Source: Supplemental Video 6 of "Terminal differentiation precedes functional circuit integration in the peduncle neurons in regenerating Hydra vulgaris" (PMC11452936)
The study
The authors cut Hydra vulgaris in half across the body, discard the lower (foot) half, and let the upper half regrow a foot, which takes about 48 h. They image the regrowing foot in 20-minute sessions every 4 or 8 h, up to 44 h after the cut, to follow both nerve cell identity and nerve cell activity.

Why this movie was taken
It is one of three movies of regenerating feet at different stages. The label +4h means 4 h after the session in which tdTomato-positive nuclei were first seen in the animal, not 4 h after the cut. The animals are transgenic: GCaMP7s (green, brighter when calcium rises) is in all neurons; nuclear tdTomato (magenta) marks ec5 neurons, a type found in the peduncle, just above the basal disk. Imaging is by SCAPE light-sheet microscopy, about 1.3 volumes per second, played at 1X. The three panels show the same volume from three directions: XY (bottom left), XZ (top left) and YZ (top right). Scale bar 100 µm. No clock is printed.

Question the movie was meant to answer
At this stage, which neurons show calcium activity, and how does its timing compare from cell to cell?

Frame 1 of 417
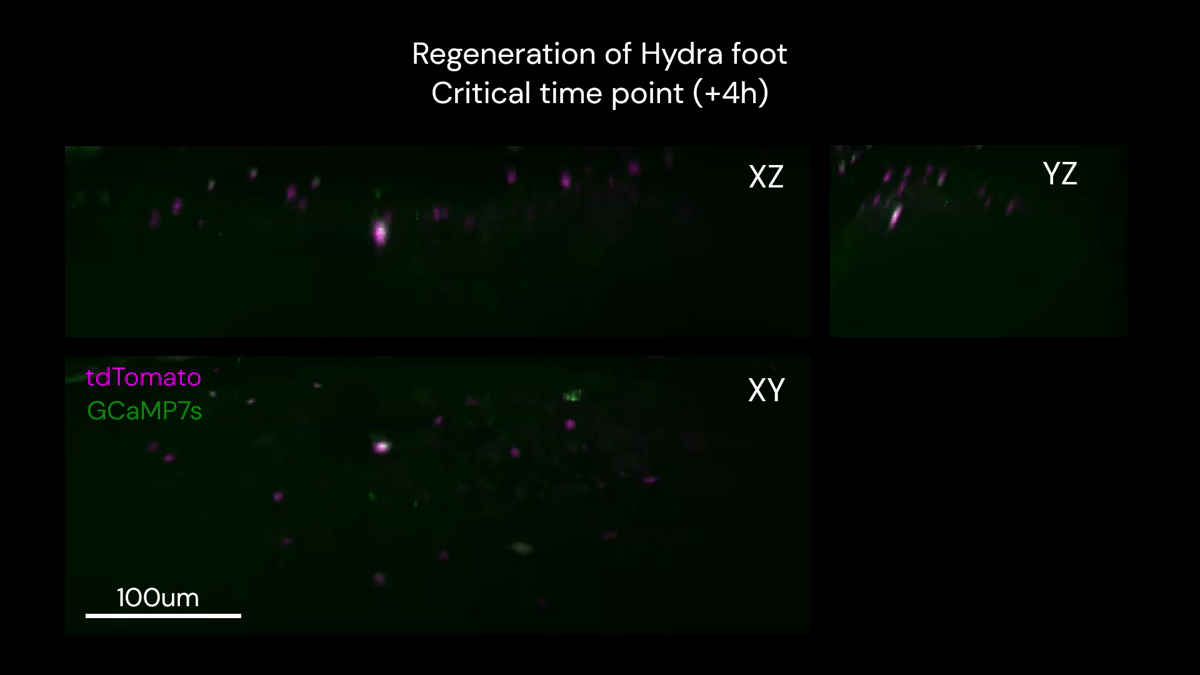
The regenerating foot is rebuilding its part of the nerve net, a sheet of neurons linked through thin neurites without a central brain. In intact Hydra, ec5 neurons of the peduncle belong to the contraction-burst circuit, whose members fire almost together before and during the shortening of the body. Because the original foot was discarded, ec5 neurons here must come from interstitial stem cells or from conversion of existing neurons; this movie alone cannot tell which. Nuclear tdTomato reports that a cell has switched on the ec5 marker, and pan-neuronal GCaMP7s reports its calcium, so together they test whether a cell with ec5 identity is active yet, and whether it fires in step with others.

At this moment the ec5 programme is already on in well over a dozen cells, seen as separate nuclei scattered through a shallow, curved layer that fits the ectoderm. Most show little GCaMP7s signal, so they appear quiet. One nucleus, much brighter than the rest, coincides with strong GCaMP7s, and a few other cells show GCaMP7s with little or no tdTomato, probably other neuron types or cells not yet ec5. A single frame cannot separate a calcium rise from high resting indicator; changes over time will decide.

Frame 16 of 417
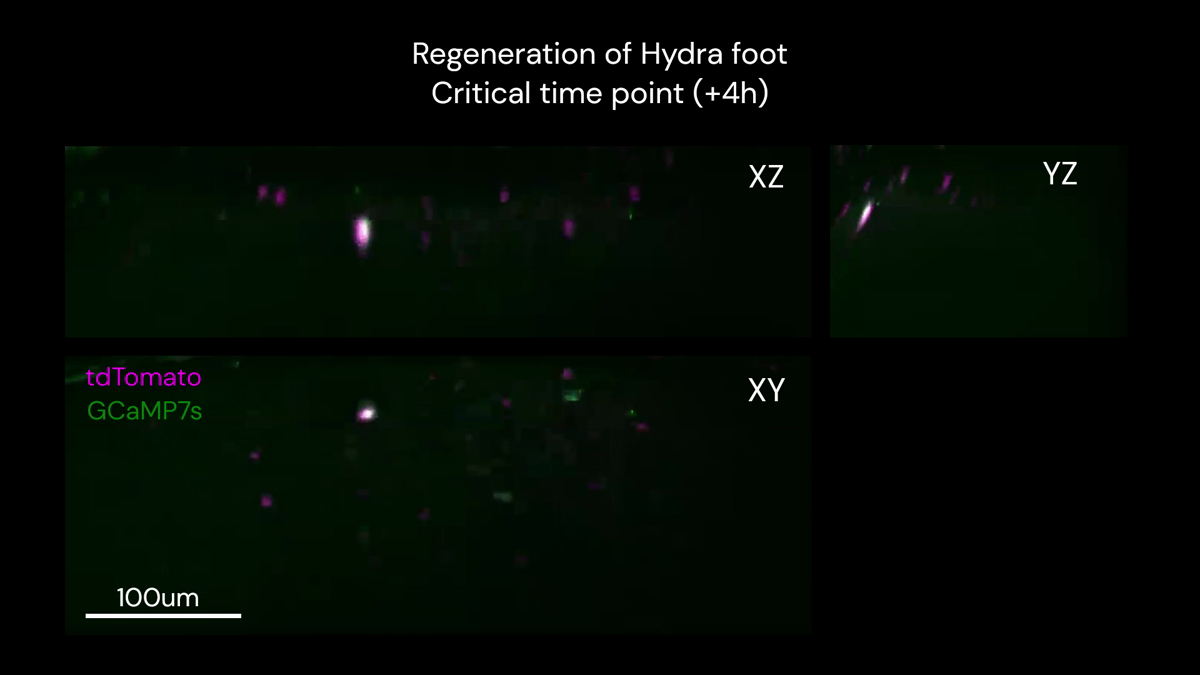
The regenerating foot moves as a body here, while its ec5 neurons show no shared calcium event. The tdTomato nuclei shift together by roughly 20–35 µm, far too fast for cell migration, so the epithelial muscle is probably bending or rolling the tissue, or the animal is drifting passively. Spacing between several nuclei widens slightly, which argues against a contraction. Some nuclei leave the imaged volume or sink and dim, so fewer visible nuclei do not mean lost ec5 identity.

The brightest ec5 cell dims slightly, then brightens steadily. This could be the start of a calcium rise, but its movement through the light sheet could contribute, since tdTomato also looks a little stronger in some neighbours. Most other ec5 cells stay low in GCaMP7s, so nothing yet shows coupled firing.

One correction: one GCaMP7s-only patch stays fixed while nuclei move past it, so it is probably not a neuron in this tissue.

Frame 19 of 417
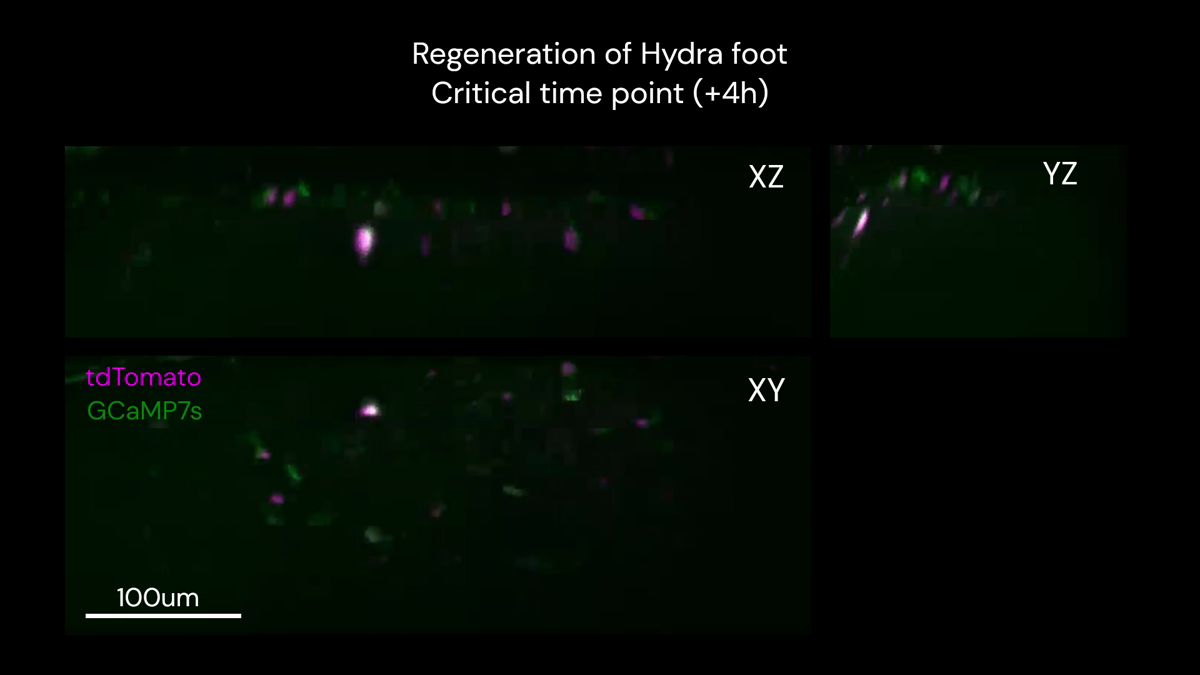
A group of neurons in the shallow layer of the regenerating foot becomes active together: GCaMP7s rises in several cells that were dark or faint between two consecutive volumes, so in under about a second at 1.3 volumes per second. tdTomato also brightens in some nuclei, so part of their gain may be optical, but an elongated cell between two ec5 nuclei goes from nothing to bright without any tdTomato, which makes this a real calcium rise. It is also too abrupt to be new indicator expression.

Some responders show no clear tdTomato, including that elongated cell, so they are probably other neuron types or cells not yet ec5. At least one ec5 nucleus beside it gains a GCaMP7s flank, and a rounded cell farther along fills with GCaMP7s around a faint tdTomato nucleus. Others do not respond, including the ec5 nucleus just below the elongated cell. ec5 identity therefore does not yet predict joining this event. The brightest ec5 cell shows no comparable jump, which weakens the earlier idea that its brightening began a calcium rise.

Nuclei on one side move about 6–8 µm toward nearly stationary ones. This could be early shortening linked to the firing, but bending would look similar.

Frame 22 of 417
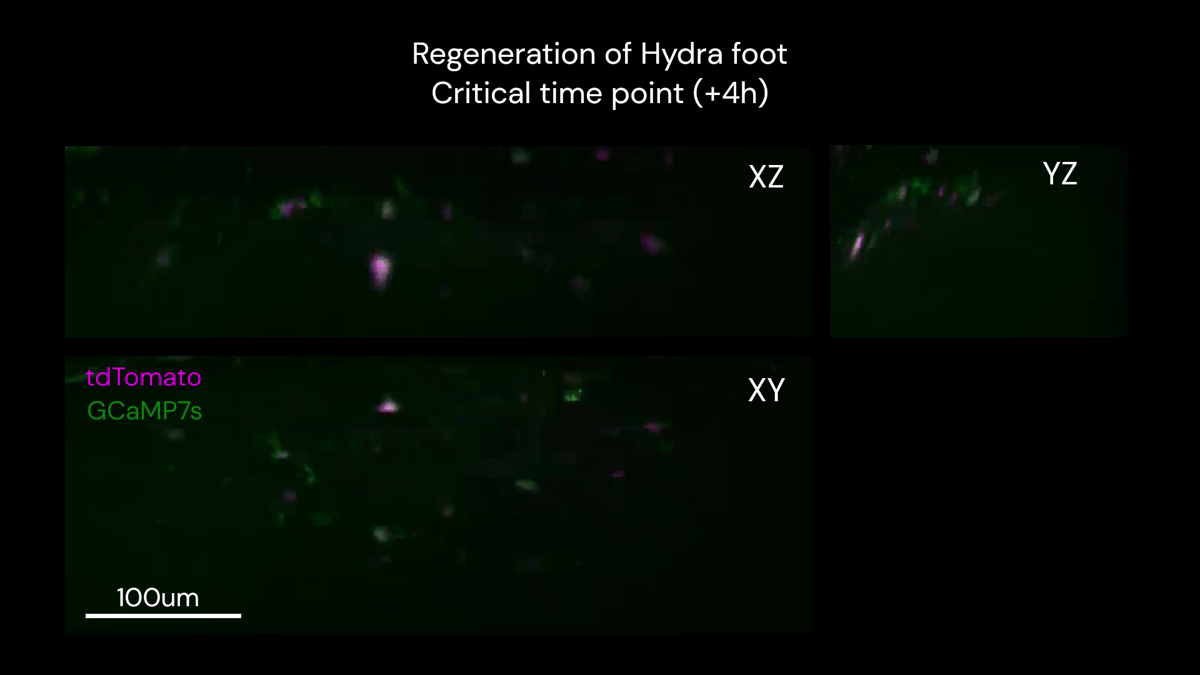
The neurons that rose together are still active one volume later, under a second after the rise, with no new recruits I can identify. That is too short to call the elevation sustained. GCaMP7s persists around the upper ec5 nucleus of the active cluster and in the elongated cell beside it, whose signal now looks more like a curved process. That nucleus turns paler, as GCaMP7s overlaps weaker tdTomato. It may be sharing the calcium rise, or an active neighbour may be overlapping it. The ec5 nucleus just below still shows none.

Most nuclei shift the same way by about 6–13 µm, and several on the flank, including the brightest ec5 cell, sink 20–30 µm while shallow ones barely change depth. Spacing along the shift changes little, so the tissue is probably rolling or bending, which weakens my suggestion of early shortening. The brightest ec5 cell and some other sinking nuclei dim, probably from depth, so dimming here does not show falling calcium or lost identity.

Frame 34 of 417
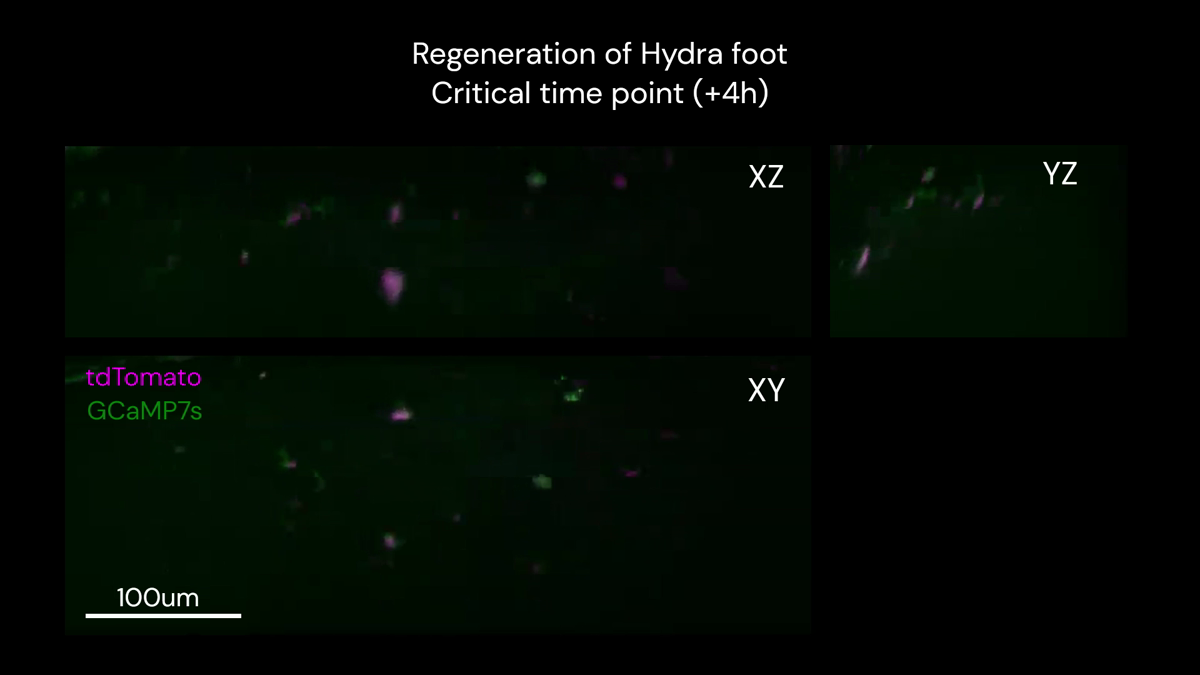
The shared calcium event is subsiding as the regenerating foot keeps moving. GCaMP7s fades around the upper ec5 nucleus of the active cluster and in the curved process beside it, leaving weak remnants, while several other GCaMP7s patches are lost.

Two ec5 cells outside the cluster also lose GCaMP7s relative to tdTomato. The shallower one changes most clearly: its nucleus sinks only about 3 µm, yet goes from pale to mostly tdTomato by the middle of the interval. This suggests that its calcium had been raised and fell at about the same time as its neighbours', so ec5 participation may be wider than I credited. The brightest ec5 cell changes more gradually and sinks about 10 µm, so light scattering could contribute. A GCaMP7s-rich cell farther along stays bright, so the decline is not uniform.

Most nuclei drift a further 5–10 µm the same way, mostly sinking, which favours continued rolling or bending over shortening. A small tdTomato-positive cell appears near the volume's edge, probably carried in rather than newly switched on.

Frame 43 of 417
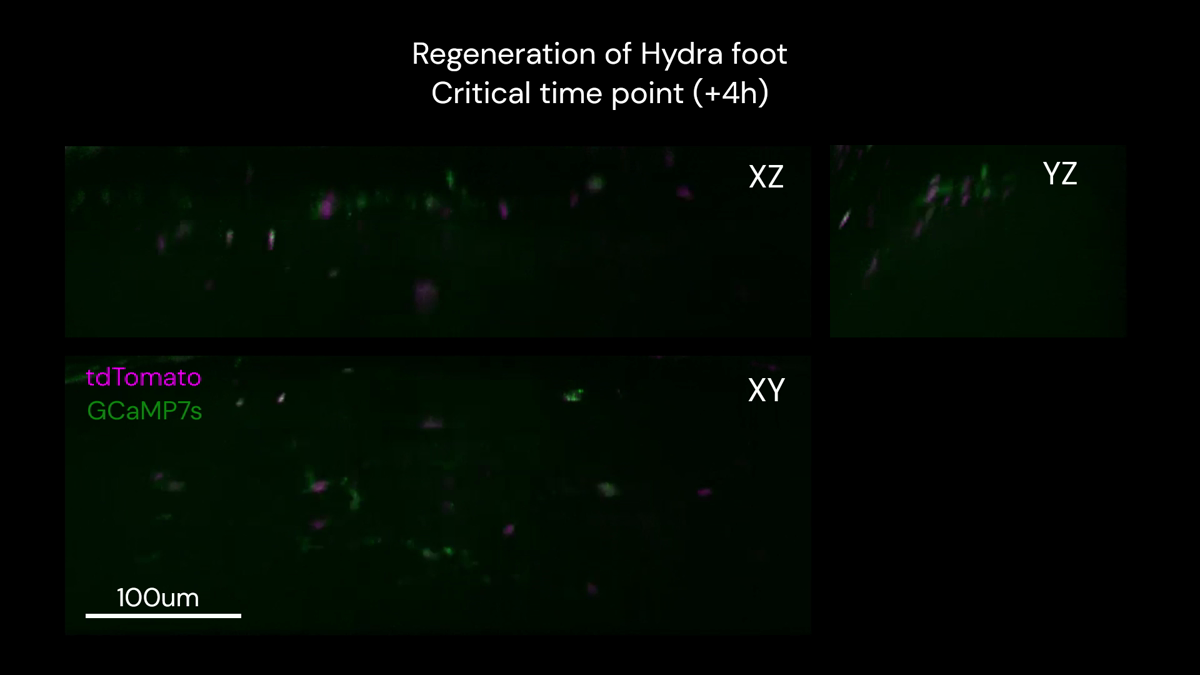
A second shared calcium event begins, and it recruits some of the same neurons as the first. The shallower ec5 cell that had lost GCaMP7s turns pale again while the tissue is still almost motionless, with faint puncta appearing around it. One volume later, under a second, GCaMP7s returns beside the upper ec5 nucleus of the cluster and in the curved process, and a new string of spots, probably neurites or small neurons, lights up near the shallower ec5 cell. This repeat supports at least one ec5 cell being part of the active group. The lower ec5 nucleus of the cluster and several farther along show no clear GCaMP7s.

Movement follows in that later volume: nuclei jump about 25–40 µm, all to the same side, while fanning apart along the other axis so that their spacing widens by roughly 7–16%. The jump reverses the slow drift that preceded it. Such a fast pull with widening would fit a contraction that shortens the tissue outside this view, although a turning curved surface would look similar. Calcium came first, so the neurons may drive the movement, but order alone cannot prove it. The brightest ec5 cell loses both signals as it sinks, so its dimming is probably optical.

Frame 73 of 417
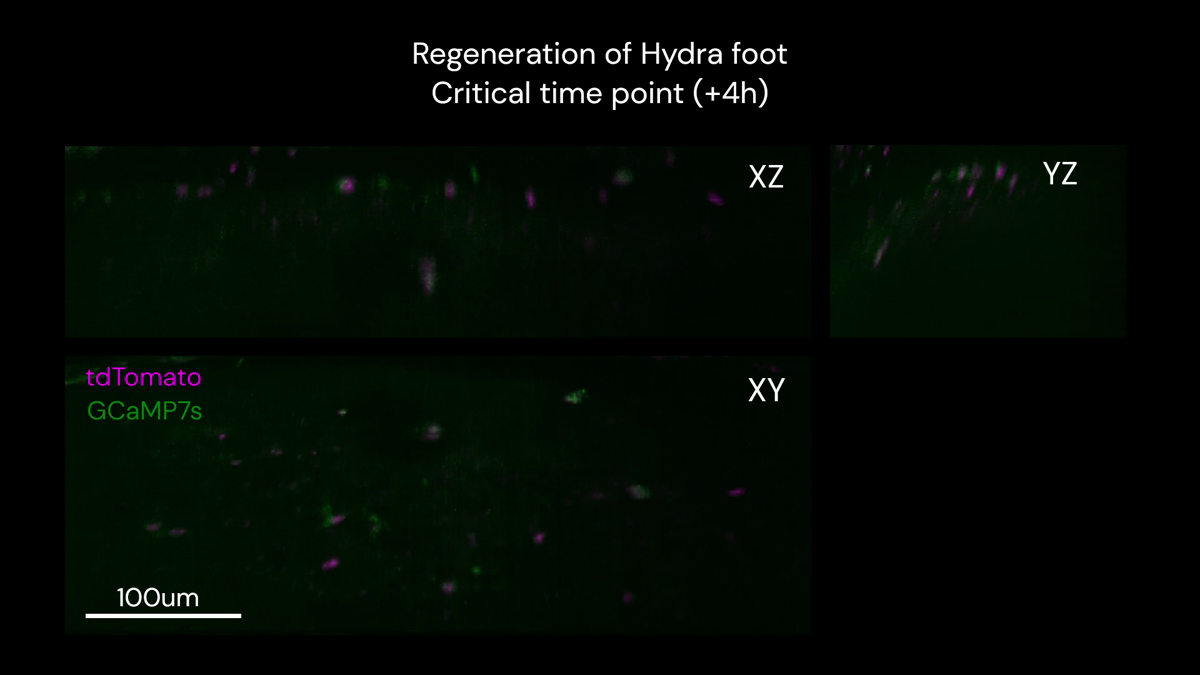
The active neurons let their second calcium event fade and then fire a third time, so the same small group appears to be cycling repeatedly. GCaMP7s dims in the curved process and in the string of spots near the shallower ec5 cell while the tissue barely moves. It then returns at these sites and beside the upper ec5 nucleus, before most of the displacement begins. By the end it has weakened again, leaving the shallower ec5 cell mostly tdTomato. The lower ec5 nucleus still shows no clear GCaMP7s, so ec5 identity and participation remain separable.

Nuclei then shift quickly by about 20–25 µm within two volumes, all to the same side and fanning apart by roughly 7–12% along the other axis, as in the second event. Calcium again rises before the largest step, by about one volume, which strengthens a link between firing and a fast pull on this tissue without proving it. The cluster also rises by about 13 µm, so bending or rolling contributes.

A deep ec5 cell turns paler late, after the others brightened. It also rises, so reduced scattering of GCaMP7s light could mimic delayed activity. Small tdTomato nuclei appearing at the flank were probably carried in.

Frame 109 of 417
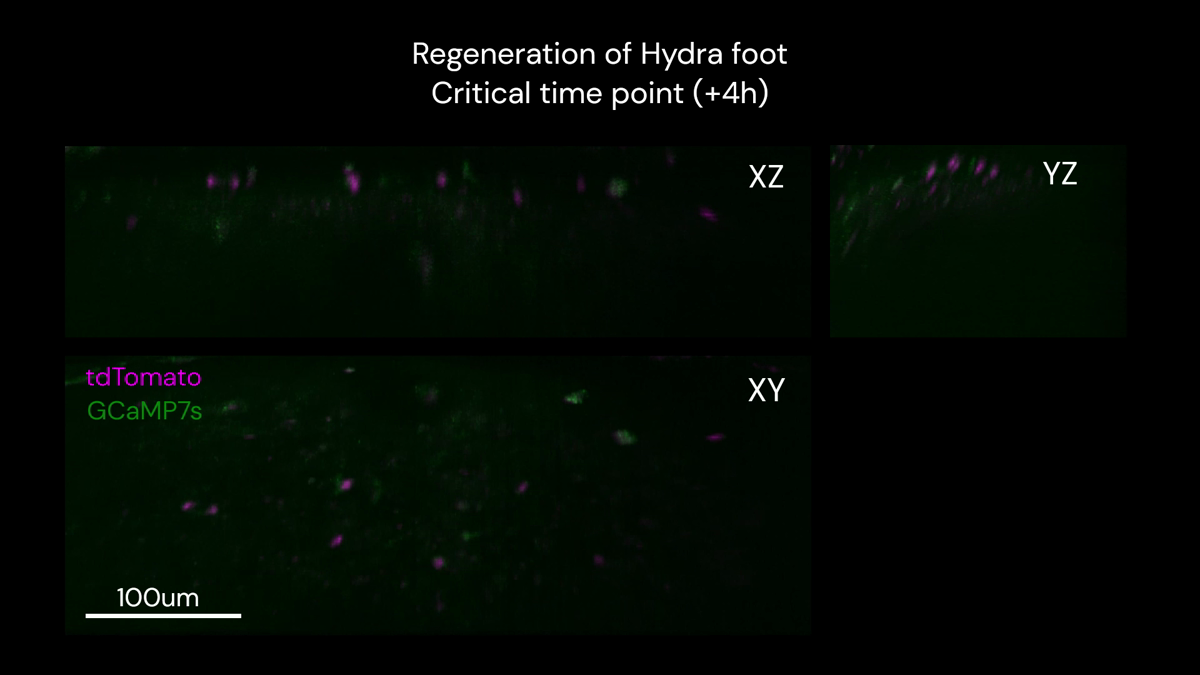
The small active group goes through another calcium cycle, which strengthens the case for repeated, coordinated firing. GCaMP7s first fades around the upper ec5 nucleus and the curved process, then returns there while the shallower ec5 cell turns pale again. Two paired ec5 nuclei farther along the foot also look paler, so they may have joined. By the end all these nuclei are mostly tdTomato, and the lower ec5 nucleus again shows no clear response.

Nuclei toward opposite ends move closer after the third event, partly spread as calcium rises again, and converge once it falls, ending about 10–13% closer along the foot. This revives local shortening as a possibility, although a rolling curved surface could mimic it.

The deep ec5 cell brightens while the group is quiet, then dims as the group fires. Its tdTomato changes too, as it rises and sinks by about 10 µm, so this is probably largely optical and weakens my suggestion of delayed activity.

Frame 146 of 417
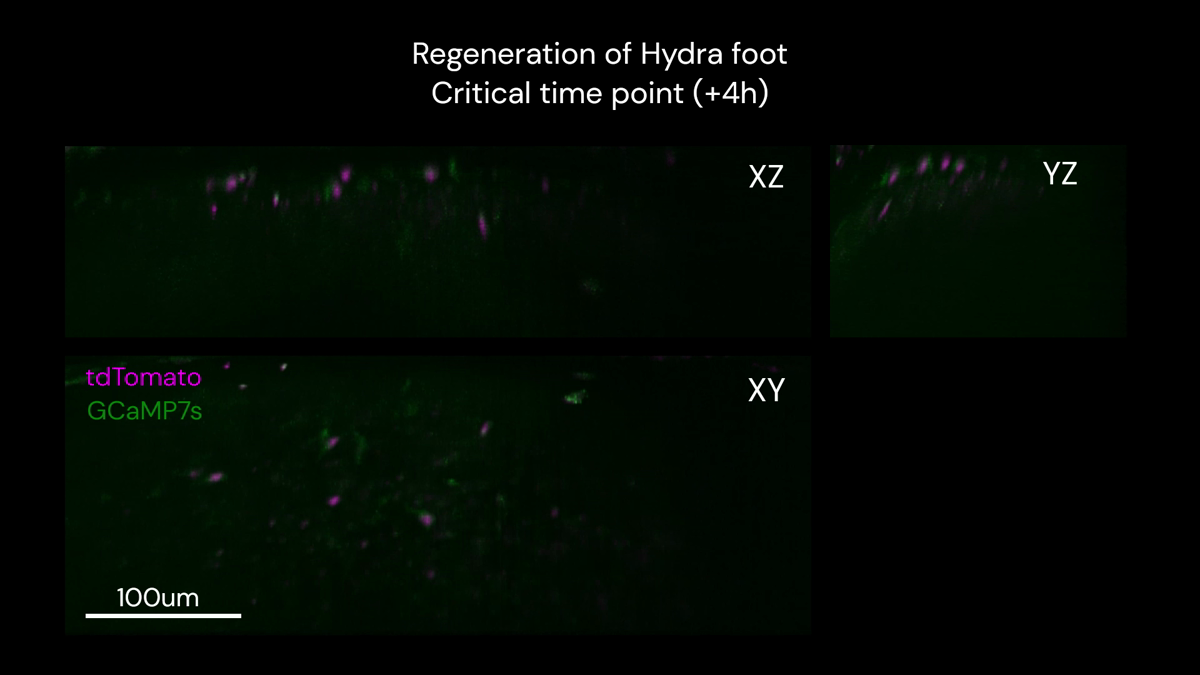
The active group stays quiet while the regenerating foot moves slowly, then fires again with wider ec5 participation. Within one volume GCaMP7s rises around the upper ec5 nucleus, in the curved process and at the shallower ec5 cell with its neighbouring spots, with no clear leader. The paired nuclei pale with them, strengthening the case that they belong. An ec5 nucleus nearer the flank also pales, despite sinking, then returns to mostly tdTomato at nearly constant depth, so it is probably a genuine new responder. The lower ec5 nucleus still shows no clear rise. The event is fading by the end, though the shallower cell remains pale.

Two kinds of movement differ here. While the group is quiet, nuclei drift about 30 µm one way over some 5 s, and the lower and shallower ones draw about 20% closer. As calcium rises, nuclei step back about 5 µm the other way and those two separate by about 15% within two volumes. The firing movement is thus small but abrupt and opposite to the drift, as in the earlier events, so slow relaxation between firings and a quick pull with each is a likely reading. The GCaMP7s-rich cell sinks some 60 µm, so rolling clearly contributes. Its dimming, and the deep ec5 cell's loss of both signals, are probably optical.

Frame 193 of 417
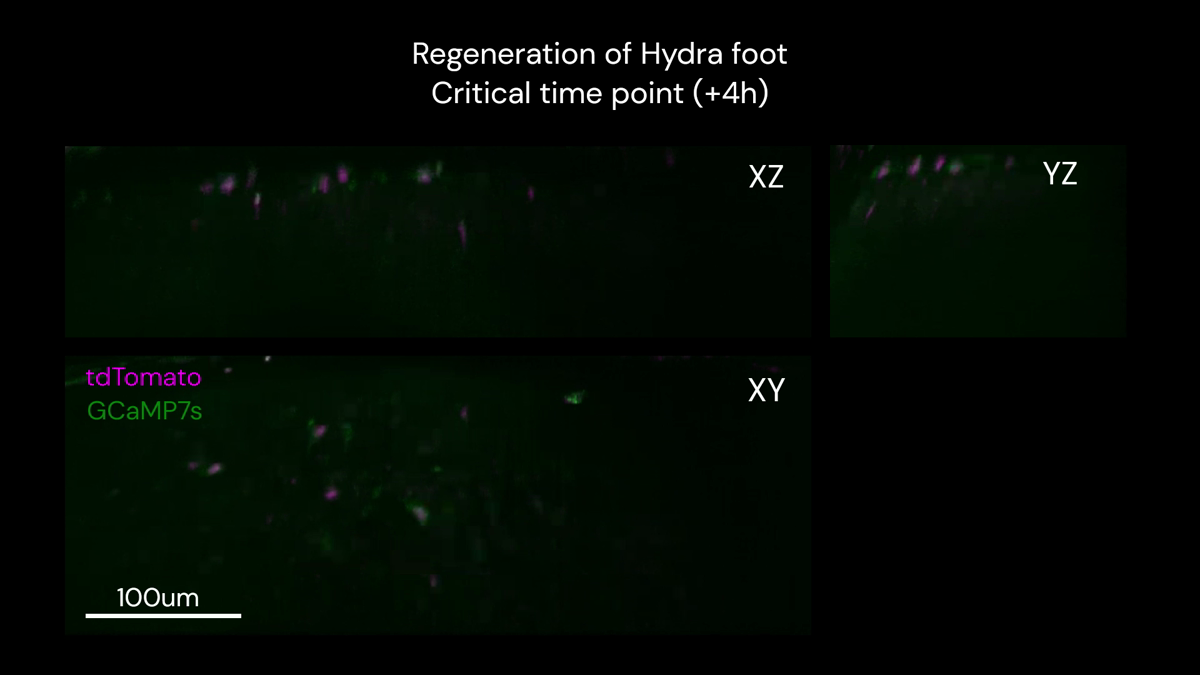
The active group falls quiet, fires again together, and is starting a further cycle at the end. GCaMP7s first fades around the upper ec5 nucleus and the curved process, and the shallower ec5 cell returns to mostly tdTomato. Then, within one volume, GCaMP7s rises in the shallower cell and its neighbouring spots, in the process, around the upper ec5 nucleus and at the paired nuclei, and it strengthens further in the next volume. No cell clearly leads. The event weakens, but the shallower cell and the pair are pale again in the last volume, before the process has changed.

A deeper ec5 cell also turns paler at the main peak, although it lies deeper than at the start. Scattering would favour the opposite change, so some ec5 participation there is plausible again. The lower ec5 nucleus still shows no clear rise.

While the group is quiet, nuclei drift back and the lower and shallower ones draw about 15% closer. The tissue is almost still in the volume when calcium rises, and in the next one nuclei jump about 14 µm the other way and those two separate by some 20%. Calcium thus precedes the fast movement by about a second or less, and widening again goes with firing rather than with quiet, though rolling could add to it.

